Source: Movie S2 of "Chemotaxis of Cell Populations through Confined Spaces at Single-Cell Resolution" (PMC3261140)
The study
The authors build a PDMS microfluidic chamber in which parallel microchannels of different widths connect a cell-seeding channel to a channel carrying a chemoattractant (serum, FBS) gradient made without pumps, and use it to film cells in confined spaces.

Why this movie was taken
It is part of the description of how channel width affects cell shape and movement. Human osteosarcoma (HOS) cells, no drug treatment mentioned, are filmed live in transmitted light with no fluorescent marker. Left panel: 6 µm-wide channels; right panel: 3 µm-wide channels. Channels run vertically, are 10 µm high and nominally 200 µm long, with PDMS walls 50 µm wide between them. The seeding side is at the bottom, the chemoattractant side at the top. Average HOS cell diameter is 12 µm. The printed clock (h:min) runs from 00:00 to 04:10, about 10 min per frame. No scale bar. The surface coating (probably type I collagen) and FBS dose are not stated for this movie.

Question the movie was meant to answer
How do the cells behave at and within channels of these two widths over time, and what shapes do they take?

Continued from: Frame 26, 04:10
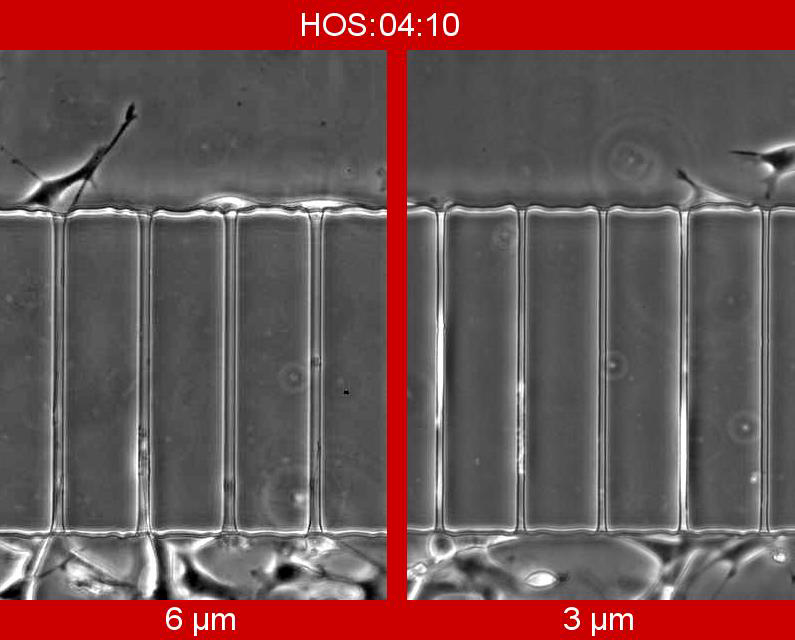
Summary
HOS cells probably cross by pushing actin-rich protrusions forward, gripping the walls, then drawing the bulky body and rear after them with actomyosin. In the 6 µm channels these steps usually stay coupled. The leader, about 40 µm inside at 00:00, is out by 01:20. Others follow at about 02:00 and 02:30, one more at 03:50, and a fifth is outside by 04:00 except for a short plug in the exit; successive cells reuse channels. The exception is a thin 6 µm process that spans the channel and reaches 75 µm beyond it by 04:10 with no swollen body behind it. In the 3 µm channels, fronts reach far but bodies lag. The lead cell first protrudes outside at 01:00, withdraws, tries again from 01:40, and is wholly out only by 04:00; its rear creeps from about 18 µm (01:30) to 74 µm (02:50), then speeds up. A second cell keeps most of its bulk low while protruding outside, a third thins its front to reach the exit, and an enclosed cell stalls from about 01:10, shortens and dims at 03:50, then turns beaded. Emerged cells of both widths spread and crawl again, so confinement need not prevent recovery. Nuclear deformation, wall friction and rear adhesion could each limit the narrow crossing; without labels, the movie cannot separate them. In breast cancer cells, cytoplasm protrudes into channels of any width while the nucleus limits whole-cell entry below about 7 × 5 µm (PMC4567073), which fits this split.

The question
The movie answers shape clearly and movement partly. In 6 µm channels, cells become spindles about 50 µm or longer with thin leading processes (01:10, 02:10), advance up to about 33 µm per 10 min inside and at least 50 µm in the leader's exit step, and regain multipolar shapes outside (02:10, 03:10). In 3 µm channels, they become bright threads, often 70–100 µm or longer, with long stalls and reversals. From four 6 µm channels five cells emerge, the last almost completely; from five 3 µm channels only one does (04:10). Narrowness therefore probably slows body transport more than protrusion. Sampled frames from the authors' panoramic movie show the same contrast in one block of channels: from 03:10 to 08:10, cells stand outside 6 µm exits but not outside the 3 µm ones. Few cells, unequal starting positions and cell states, and no serum-free control prevent firm rates or proof of chemotaxis.

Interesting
1. Protrusion and body transport separate most in 3 µm channels: the lead cell first shows a front outside three hours before full exit, and for over two hours without a long break. Its body speeds up late, with strands still trailing and no visible moment of detachment. Rear adhesion, nuclear drag or weak outside traction may be limiting. The delay is clear; its cause is uncertain. Label nuclei and adhesions, cut the rear by laser, or inhibit myosin II.

2. The enclosed 3 µm cell stalls for over two hours, shortens and dims, then becomes beaded (03:50–04:10). Prolonged squeezing might cause nuclear rupture or death, or an already unhealthy cell might have stalled. In other cell types, continuous tight confinement can cause nuclear rupture and apoptosis, measured over days and dependent on cell line (PMC10427377), so death within hours would be fast. Confidence is low, from one cell. Film NLS-GFP with caspase and membrane-integrity dyes across widths.

3. Some emerged 6 µm cells move sideways or stay along the exit wall, whereas the first two move deeper after close contact and separation (02:00–02:20). Serum guidance may weaken outside the channels, with contact repulsion redirecting cells. Confidence is low to moderate. Track many cells at low density, with gradient, uniform and no serum, while measuring the gradient with a fluorescent tracer.

